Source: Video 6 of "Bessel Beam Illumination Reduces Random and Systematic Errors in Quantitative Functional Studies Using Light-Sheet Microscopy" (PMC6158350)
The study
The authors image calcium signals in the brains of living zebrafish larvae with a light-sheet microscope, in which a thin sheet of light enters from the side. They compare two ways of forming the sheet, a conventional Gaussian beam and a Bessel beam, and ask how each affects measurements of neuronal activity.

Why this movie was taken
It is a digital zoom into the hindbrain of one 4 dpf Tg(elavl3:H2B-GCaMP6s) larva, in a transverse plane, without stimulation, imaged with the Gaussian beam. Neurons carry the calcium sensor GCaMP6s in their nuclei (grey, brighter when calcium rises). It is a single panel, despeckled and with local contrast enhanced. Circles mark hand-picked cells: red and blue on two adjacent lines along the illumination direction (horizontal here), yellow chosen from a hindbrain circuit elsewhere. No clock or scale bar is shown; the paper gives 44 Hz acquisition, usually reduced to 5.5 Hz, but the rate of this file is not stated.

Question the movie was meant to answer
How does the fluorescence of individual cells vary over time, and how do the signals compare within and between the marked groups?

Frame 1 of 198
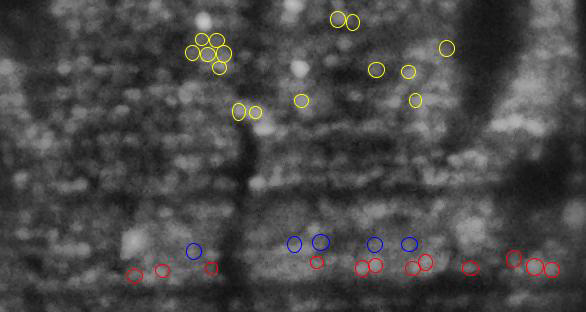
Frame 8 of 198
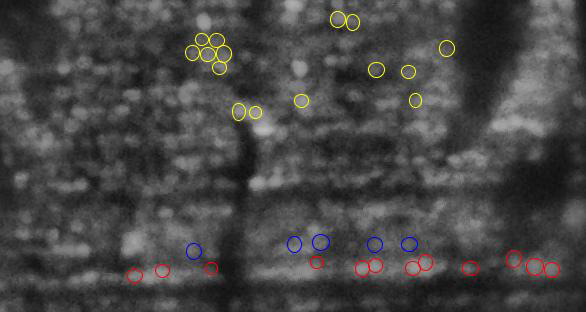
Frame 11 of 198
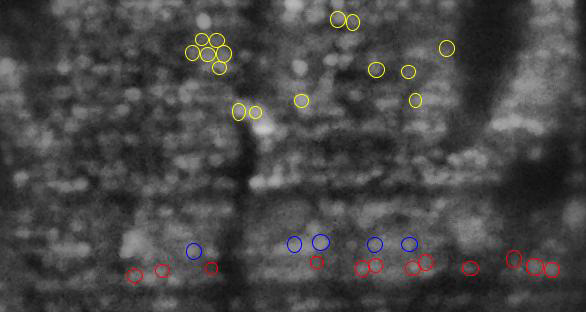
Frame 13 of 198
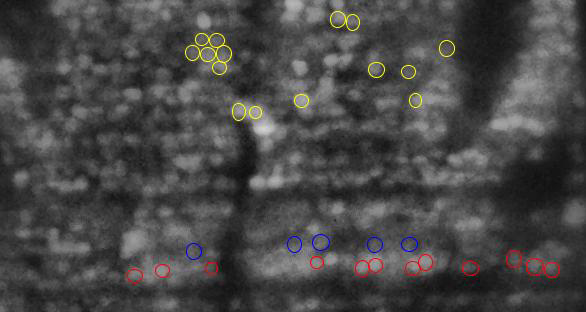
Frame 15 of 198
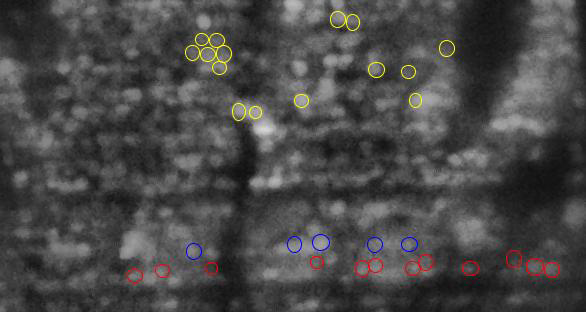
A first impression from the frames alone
A single large bilateral burst at the start of recording spreads from medial to lateral cells. Seen: the medial pair and strip brighten from about frame 8 and level off by 17-22. The tissue around the lateral circuit cell and other lateral groups brighten later and peak around 25-38, then all fade. Nothing of this size returns in the remaining 140 frames. Known: visible laser light can stimulate larvae, and the described hindbrain oscillator alternates left and right. Inference: a response to illumination onset, arousal or a motor attempt, so a movie described as unstimulated may begin with an evoked transient. The order could be true recruitment or just slower accumulation of calcium in lateral cells.

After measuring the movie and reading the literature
Two-step burst of activity opens a "resting" movie
In the first seconds of one movie of one fish larva, described as unstimulated, many nerve cells in the spinal cord and hindbrain switch on together and others, lying on average further from the midline, switch on about eight frames later; it is the largest event in the short clip, and its cause was not tested.

What caused this burst could not be tested: there is no tail record, no marked laser onset and no second recording that shows it. It is one event in one larva.

It is nevertheless real. Discrete nuclei on both sides of the hindbrain brighten and fade in an image that shifts by no more than 0.05 pixel and never saturates. Video 5, the wide view of the same recording, shows spinal cord, hindbrain columns and midline midbrain taking part. Active area rises from 0.6% to about 4.6% of brain pixels and never exceeds 0.11% after frame 100.

The first reader saw activity spreading outward. Of 371 detected cells, 196 rise after the start. Cells making a large jump number 49 at frame 10, 19 at frame 13 and 42 at frame 16, with at most five in any window after frame 70. Only two cells jump at both frames 8 and 16. Simulated slow rises with a shared onset were read slightly early, not late, so slow calcium accumulation is a poor explanation. A formal test for two peaks was not made, and fitted onsets show only a shoulder.

Position is less secure. Hindbrain cells that jump at frame 16 (n=23) lie further out than those at frame 8 (n=19), 83 versus 56 pixels, p=0.0009. Yet 8 of 23 medial cells are late, the left side shows no significant order (n=33), and neither does the midbrain (n=63). The midline pair was already bright at frame 1.

Cord and hindbrain columns suggest a swim or struggle attempt, by inference. Both sides rise together, unlike an alternating oscillator.

Light onset is possible: cells high at frame 1 are mainly in or rostral to the midbrain (54 of 152). Against it, at 5.5 Hz the clip lasts only about 36 s, the paper plots about ten minutes of recurring peaks, and equal peaks recur in another larva. Videos 1 and 2 only decline, perhaps through photophysics. A spontaneous bout is at least as likely.

The paper calls these movies spontaneous; the passages and figures examined do not mention the burst, though Figs S6 and S7 were read only as text. Dunn and colleagues found slower lateral than medial turning cells, the nearest result. Panier and colleagues already noted that 488 nm light is a visual stimulus, Wolf and colleagues showed flash responses, and medial cells locked to swimming are known. What remains new is a bilateral later step, seen once.

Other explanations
1. Slow calcium accumulation in lateral cells with a common onset: disfavoured, not excluded for single cells. Step at frame 16 and simulation speak against it. The simulation used one decay constant and did not include sensor nonlinearity. 0.15.

2. Spontaneous bout that falls at the clip start, or a clip cut to show it: at least as likely as light. For: recurring peaks in Figs 4i and 5l. Against: largest event in the clip, within seconds of frame 1. 0.55.

3. Bleaching, photoswitching or laser warm-up: cannot make cells rise at frames 8-16 in a cellular pattern; may explain the declines in Videos 1 and 2 and part of the 82 cells high at frame 1. As cause of the burst: 0.03.

4. Blood-flow stripe flicker: gives horizontal-line signals (red cells peak throughout), not bilateral nuclei. Median pixel change is 0.08 at frame 8 and 1.03 grey levels at frame 16, so a small general brightening at the second step is present; the step threshold is at least about 6 grey levels. 0.03.

5. Movement or focus: sub-pixel lateral shifts; axial shift not measured. 0.04.

6. Alternating left-right oscillator: not supported, since sides rise together.

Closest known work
Nearest: PMC4841782 (Dunn 2016, opened): brain-wide spontaneous fictive swimming; the lateral ARTR cluster seems slower than the medial one, possibly from calcium buffering. Same: hindbrain, medial before lateral. Differs: turn-triggered, lateralised, slow dynamics. Left as new: a bilateral later group with its own onset step, in one event.

PMC3620503 (Panier 2013, opened): same 488 nm light-sheet approach; says the beam is a visual stimulus, expects rapid habituation. Same concern; no opening burst in the passages read.

PMC5608914 (Wolf 2017, opened): bilateral flashes drive both hindbrain oscillator halves, anti-correlated in size (r=-0.5). Here both sides rise together over a wider area.

PMC6134141 (Severi 2018, opened): a medial hindbrain stripe is locked to swimming; obvious struggles excluded; no later lateral group in the passages read.

Not opened, abstract only: PMC10545542, PMC9139036.

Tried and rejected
Smooth medial-to-lateral wave: disfavoured by two peaks in step counts. AR(1) deconvolution with one decay constant: too noisy per cell, replaced by breakpoint fits with simulated controls and by step counts. Cells bright at frame 1 gave longer apparent decays (28 and 57 frames) and were not used for the rate argument. Videos 1 and 2 as a clean repeat of a light response: rejected. Recurrence of the order in the later small event (frame ~112): too weak to test. Circle-based traces recovered only 8 yellow, 4 red and 1 blue ROI and the script then failed; only printed values used. Left-right correlation after frame 70 (0.97) not used, since slow decline can inflate it.

